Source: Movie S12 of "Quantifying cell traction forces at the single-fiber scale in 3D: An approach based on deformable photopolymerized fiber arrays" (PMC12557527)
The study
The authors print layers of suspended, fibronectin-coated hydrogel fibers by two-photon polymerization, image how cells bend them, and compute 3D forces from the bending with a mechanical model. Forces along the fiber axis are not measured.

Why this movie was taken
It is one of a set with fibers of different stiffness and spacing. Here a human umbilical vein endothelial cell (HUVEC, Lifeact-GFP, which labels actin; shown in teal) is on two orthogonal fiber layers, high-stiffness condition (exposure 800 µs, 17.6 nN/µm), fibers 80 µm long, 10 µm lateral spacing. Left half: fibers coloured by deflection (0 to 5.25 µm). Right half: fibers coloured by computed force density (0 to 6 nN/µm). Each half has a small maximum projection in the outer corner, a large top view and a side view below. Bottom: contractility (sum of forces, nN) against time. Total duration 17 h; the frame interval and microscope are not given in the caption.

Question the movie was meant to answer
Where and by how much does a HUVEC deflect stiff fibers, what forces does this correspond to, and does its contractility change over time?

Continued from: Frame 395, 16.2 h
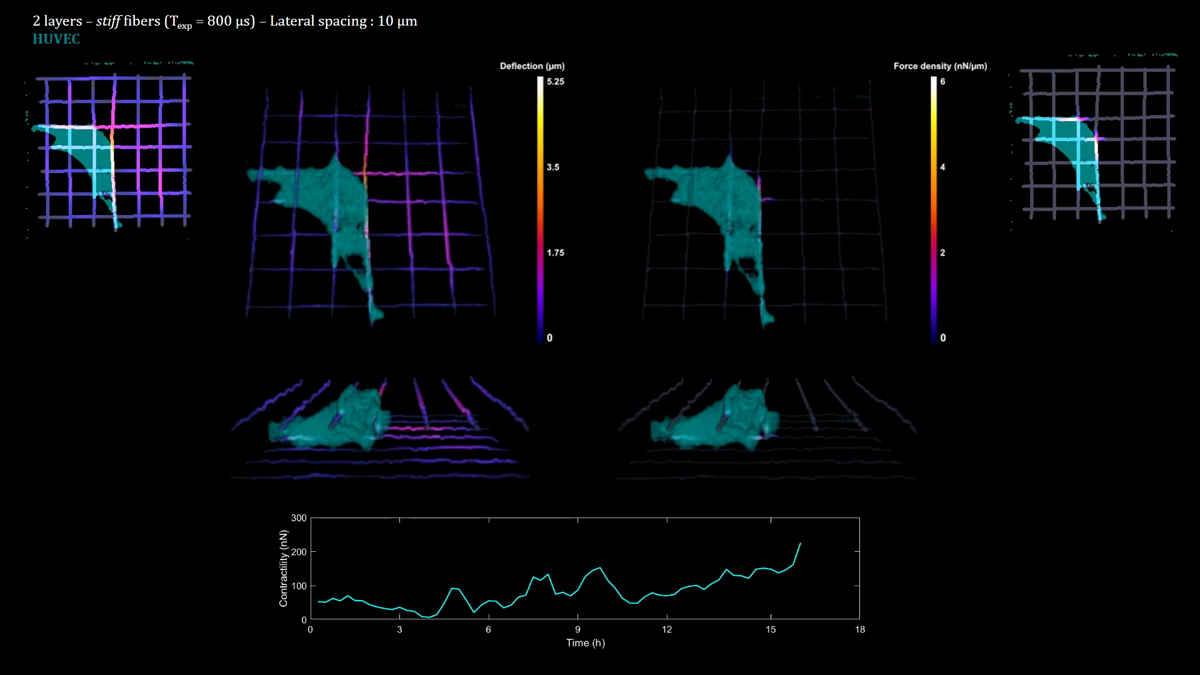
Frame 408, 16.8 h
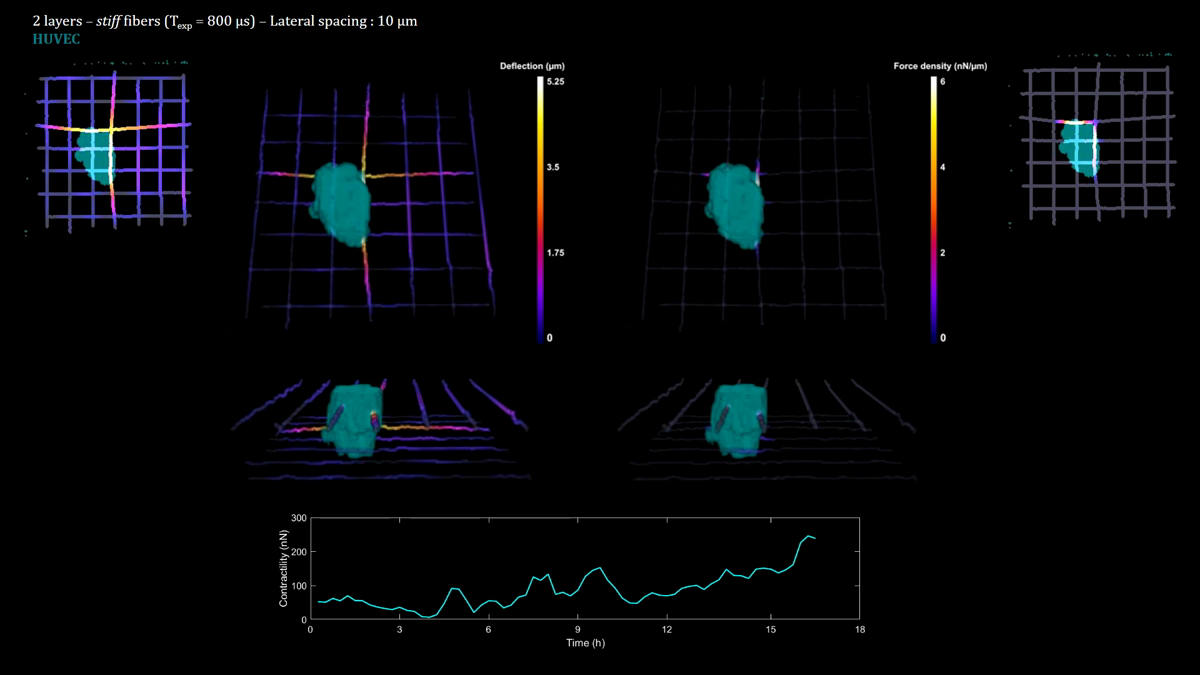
The endothelial cell has pulled in both arms of its L, one after the other, while tightening to its strongest grip so far. As the side sheet withdrew, computed force nearly doubled: the upper crossing fiber bowed toward the body by over 4 µm, its neighbour bent as well, and exposed force reached about 4 nN/µm on the crossing fiber and over 3 nN/µm on the rail. The plotted contractility peaks near 245 nN. The lower rail arm followed, leaving a deep, compact body roughly 25 µm long, yet contractility eased only slightly.

Probably myosin II is drawing central adhesions together after the distal ones released, as in the compactions near 7.5 and 9.3 h. The crossing fibers have partly straightened while force on the rail has grown, so load appears to be shifting between layers. Bending extends far along both fibers with little force beyond the cell, as expected of beams loaded locally.

The pull outlived both arms, so diagonal tension between them, suggested earlier, cannot be its main basis. Contractility fluctuates but is now well above its starting level; whether this compact state relaxes as before remains unseen.

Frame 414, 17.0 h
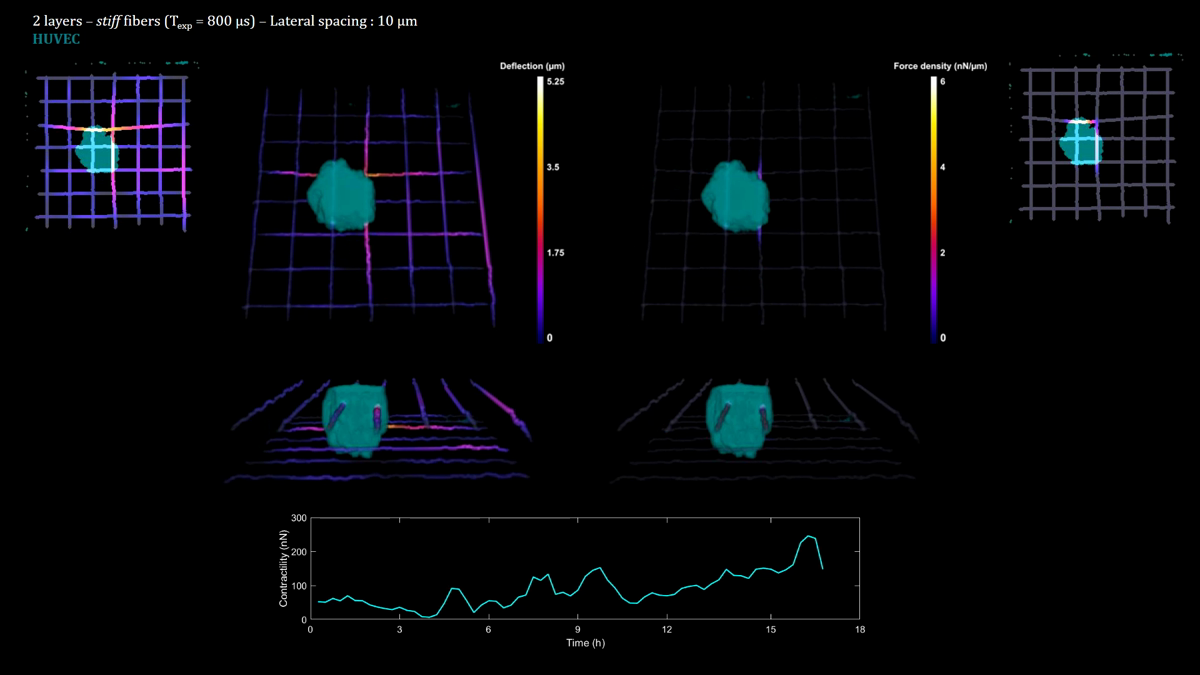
The endothelial cell is now losing pull while compact, answering the question left open at 16.8 h. Plotted contractility fell within one recording step from about 240 to 150 nN, and computed force roughly halved, as the body rounded to about 20 µm. The cell drew back from the rail's lower contact and from the rail-crossing-fiber corner, and the exposed rail relaxed from about 3–4 µm to about 2 µm. The upper crossing fiber unloaded less, staying bent by over 2 µm beside the cell and more at its upper tip. Both layers lost bending, so load is not simply moving between them, as I suggested earlier.

Adhesions probably slipped at the rail, which lost about two-thirds of its load, perhaps with falling myosin activity; the relaxation after 9.3 h took longer. Distant fibers bend more without computed force, so some background motion persists.

Over 17 h, this cell's contractility rose and fell repeatedly, ending near three times its starting value. Whether it would fall further is unseen.

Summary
This endothelial cell hangs between fibronectin-coated fibers. Known biology suggests that myosin II tension reaches the fibers through actin and integrins, and bending reports the pull across each fiber. The cell kept a body near the same two rails while extending and withdrawing arms for 17 h. Early on it shuttled along the rails (0–0.8 h), collapsed to under 10 nN near 4 h, re-spread, then rounded and spread again (5.3–5.5 h). After a brief earlier grip, it used crossing fibers repeatedly from about 6.8 h. Its arms often went out at low sideways pull, as in the crosses at 7.2 and 10.5 h. The strongest grips came as arms were drawn in around central adhesions that held (7.5, 9.3, 16.5–16.8 h). Pull relaxed by 10.5 h, rebuilt as arms turned over, peaked around 16.5 h, and dropped as the cell rounded (17.0 h). No division was resolved.

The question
Partly answered. The cell bends fibers most beneath its body and at its margins, typically by 2–4 µm when pulling hard (7.5, 9.3, 16.8 h). Exposed force is usually below 2 nN/µm, reaching about 4 in the strongest contraction (16.5 h), and appears to reach the top of the 6 nN/µm scale on single fibers beneath actin (7.5, 9.3 h). Contractility clearly changes: about 50 nN at first, under 10 near 4 h, 245 near 16.5 h, 150 at the end. The plotted curve follows an average of about three 15-minute steps of the force map, so it hides brief surges and drops, and its value at one moment should not be matched to one shape. Fine load values beneath actin stay uncertain, untouched fibers bend without computed force, and pull along fibers is unmeasured. One cell cannot give typical values.

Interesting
1. Spread does not predict pull. Long or cross-shaped cells pulled weakly at 5.5, 7.2, 8.2 and 10.5 h, and compact ones either weakly (5.3 h) or strongly (7.5, 16.8 h). Strong pull tended to appear as arms withdrew while central contacts held. Protrusion and contraction may alternate, with myosin activity or adhesion strength varying independently of shape. The mismatch is clear; its cause is not. Image a RhoA sensor and paxillin alongside force, without time averaging.

2. Plotted peaks generally rose, from about 70 to 245 nN, but in the force map the brief contraction at 7.5 h was about as strong as that at 16.5 h. Later strong pull lasted longer rather than being steadily stronger. Adhesions may mature or matrix accumulate, or two layers may simply reveal more pull directions. A trend from one cell is weak evidence. Compare many cells on one- and two-layer arrays, with and without blocking fibronectin assembly.

3. Separate-looking actin patches later joined the body (7.0, 14.0, 16.2 h). Old arms may leave thin membrane tethers that guide regrowth. I am moderately confident of links, less of guidance. Use a membrane dye with faster imaging, then cut the tethers by laser.

